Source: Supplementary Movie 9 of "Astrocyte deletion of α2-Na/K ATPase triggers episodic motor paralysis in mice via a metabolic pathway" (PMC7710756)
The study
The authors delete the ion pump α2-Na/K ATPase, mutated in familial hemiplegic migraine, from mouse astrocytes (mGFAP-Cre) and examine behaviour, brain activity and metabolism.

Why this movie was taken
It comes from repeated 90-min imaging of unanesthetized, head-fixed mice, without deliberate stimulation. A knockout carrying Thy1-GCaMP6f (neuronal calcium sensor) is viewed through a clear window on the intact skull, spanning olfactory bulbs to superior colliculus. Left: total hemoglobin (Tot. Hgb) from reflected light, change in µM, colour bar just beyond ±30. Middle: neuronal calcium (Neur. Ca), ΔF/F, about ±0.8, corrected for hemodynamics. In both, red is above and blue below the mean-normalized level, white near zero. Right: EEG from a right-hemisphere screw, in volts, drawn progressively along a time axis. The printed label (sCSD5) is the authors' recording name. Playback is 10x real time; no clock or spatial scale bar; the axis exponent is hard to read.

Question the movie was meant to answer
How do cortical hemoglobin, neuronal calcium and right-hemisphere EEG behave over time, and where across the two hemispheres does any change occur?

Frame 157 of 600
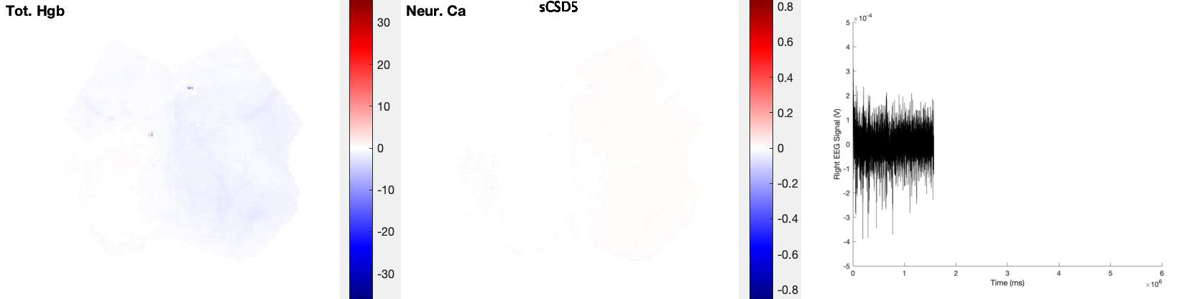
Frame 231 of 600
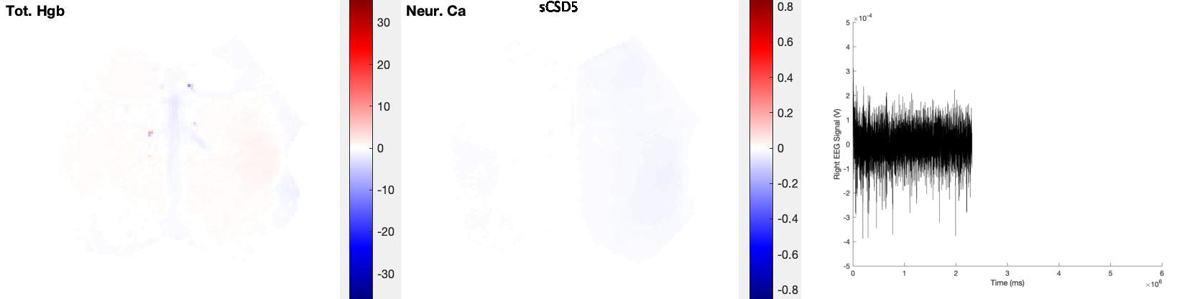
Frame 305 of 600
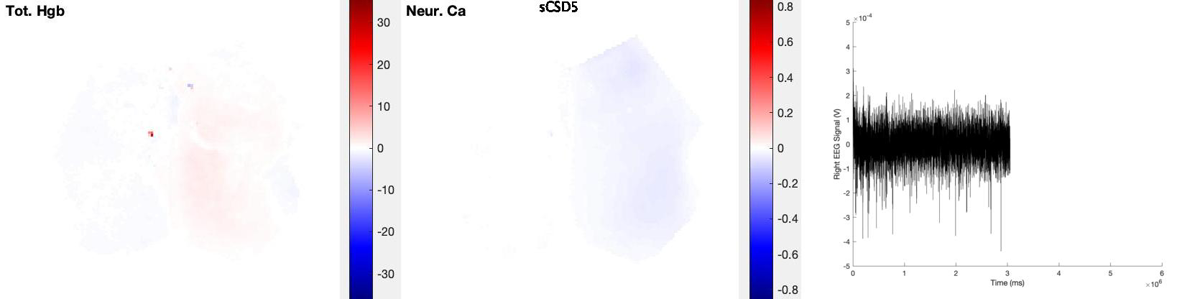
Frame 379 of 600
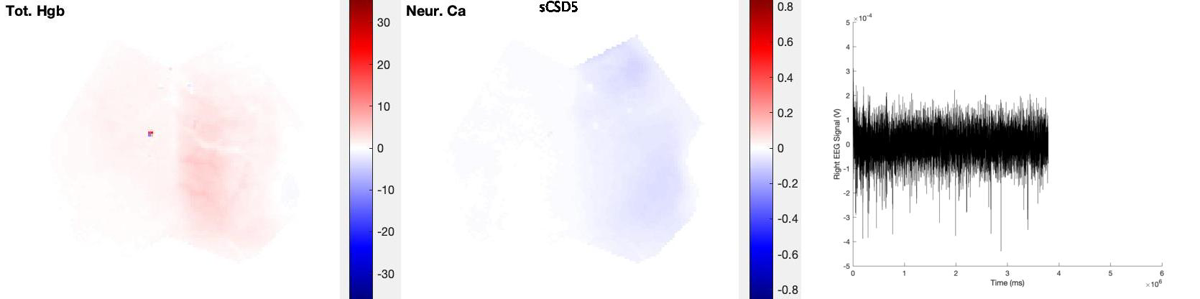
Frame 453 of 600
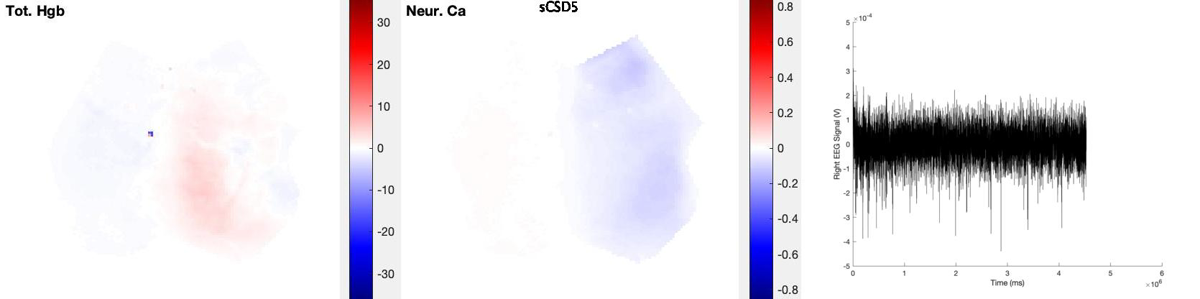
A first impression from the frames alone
One patch repeatedly loses blood volume before the wave begins next to it. Seen: the same confined patch loses about 2 µM hemoglobin near 146, 224, 271, 342, 408 and 457 s (visible around frames 228, 278, 346 and 430-464), without a calcium surge; five dips follow a large EEG deflection by 2-4 s, as recorded in the notes. The wave appears beside it about 18 s after the last dip. Inference: abnormal discharges there, or laterally out of view, may constrict local vessels and mark a vulnerable site, or repeated supply dips may themselves lower the threshold. Movement or jaw-muscle activity driving both signals at a window edge is a strong alternative.

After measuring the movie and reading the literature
Brief right-sided blood loss unrelated to waves
In one mutant mouse the same patch of right cortex briefly lost blood volume six times before a spreading wave, but it did so twelve more times after waves in two other recordings, and a second mouse whose waves ran in the left hemisphere showed three similar right-sided dips, so the dips do not mark where or when a wave will start.

The first reader saw a patch of right lateral cortex losing haemoglobin several times before a spreading depression and suggested that it marks or creates the vulnerable site. The observation holds, six of six. The link to the wave does not.

First, what cannot be tested: there is no body video, EMG, vessel diameter, blood flow or control-mouse movie, and only one record has a long stretch before a wave. Cause is therefore inferred throughout.

Each dip is a compact region that loses 1.5-2.25 µM at its peak within two seconds and recovers in two to four. In a fixed box the troughs are -0.9 to -1.65 µM, with little at the mirror site. A template of the patch finds these six and none at mirrored, medial or posterior positions, where implanted copies are recovered. Calcium rises no more than ordinary haemoglobin cross-talk predicts.

Two comparisons speak against a warning sign. In sCSD6 and sCSD7, from the same mouse, the same patch dips five and seven more times after the wave. In mouse F2, whose waves ran in the left hemisphere, the transferred template finds three dips, all on the right, one of them broad; mouse F1 has none. The dips thus follow neither the timing nor the side of the waves.

The EEG link is real here but loose. Five of six dips follow a large deflection (p = 0.012-0.019), against two of five and four of seven in the other two recordings, where chance is not excluded; most deflections are followed by no dip. After dips the opposite hemisphere gains blood more than at shifted times in all three recordings of this mouse, yet only 9 of 26 large gains come with a dip, and the F2 dips show no such gain. A movement- or arousal-linked local response is my best account, at about even odds. Muscle pressure or an effect of the right-sided EEG screw would also explain why it is always the right side.

The nearest opened paper reports an early haemoglobin fall in draining and meningeal veins at locomotion onset; the compact one-sided patch differs. The source paper neither mentions nor plots the dips: its plots average a whole hemisphere and its stills begin later. Whether the mutation matters is unknown. What survives is a modest lead: a recurring right-sided vascular dip in two of three knockout mice, unrelated to the wave.

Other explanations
1. Abnormal discharge in or lateral to the patch constricts vessels (18%). For: EEG association 5 of 6 in this movie (p = 0.012-0.019). Against: 2 of 5 (p = 0.12) and 4 of 7 (p = 0.07) in sCSD6/7, and only 3 of 16, 2 of 9 and 4 of 16 EEG groups are followed by a dip; no calcium surge beyond cross-talk; one seizure in all EEG recording. Sub-second events could be missed. 
2. Dips trigger or mark the wave (3%). For: six dips in 310 s, then a wave nearby; n = 1 pre-wave record. Against: 12 dips after waves in M3; right-sided dips in F2, whose waves were left. A formal test needs many pre-wave and wave-free records and cannot be run here. 
3. Muscle pressure, implant or optical artefact on the right (25%). For: always right in 2 mice, abrupt, EEG-linked in one movie, right screw. Against: compact, centred inside cortex, lasts 2-4 s and sometimes ends along a vessel-like strip. Not excluded. 
4. Global regression or display artefact (4%). Methods mention global regression, but the displayed whole-brain mean runs from +1.37 to -1.79 µM, so full regression was not applied to these frames (inference).

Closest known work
Nearest opened: PMC11931294, spontaneous locomotion in awake mice: a fast early HbT decrease in draining and meningeal veins before cortical HbT rises. Same: abrupt early loss, later wide rise. Differs: those are large veins near the midline and dura, while whisker-region artery and vein only rise; here it is a compact right-sided patch, and locomotion was not recorded. 
PMC7907164 (opened), epileptic rats: blood flow falls just before interictal spikes while HbT changes in both directions around them. Differs: here the fall follows the EEG deflection and spikes are not shown to be epileptic. 
Abstract only: PMC4181491 (dural vessels constrict with locomotion); PMC6952313 (spontaneous CSDs in FHM3 mice); PMC9903222 (inverse blood response to the depolarization itself); PMC6240030 (CSD and epileptiform susceptibility in FHM2 mice). 
Left as new: a recurring, compact, right-only parenchymal HbT dip in these knockouts. I found no such report in 10 or fewer searches, which is a weak negative.

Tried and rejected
Noise: rejected (with implanted positive controls; recovery in sCSD6/7 is only 5-9 of 9-10 at full size, so counts there are minimums). Calcium discharge: the rise is matched by cross-talk. Prodrome: rejected as a specific claim by 12 post-wave dips in M3 and 3 contralateral-to-wave dips in F2. One-to-one EEG link: rejected in both directions. One-to-one link to global rises: also rejected, 9 of 26 rises have a dip, which weakens my own movement account. My earlier statement that other mice lack the dip was wrong: transferring the template found three in F2. Focal-detector hits in sCSD7 at 49 and 56 are the wave rim. Upstroke averages in other mice are biased by selection and not used.

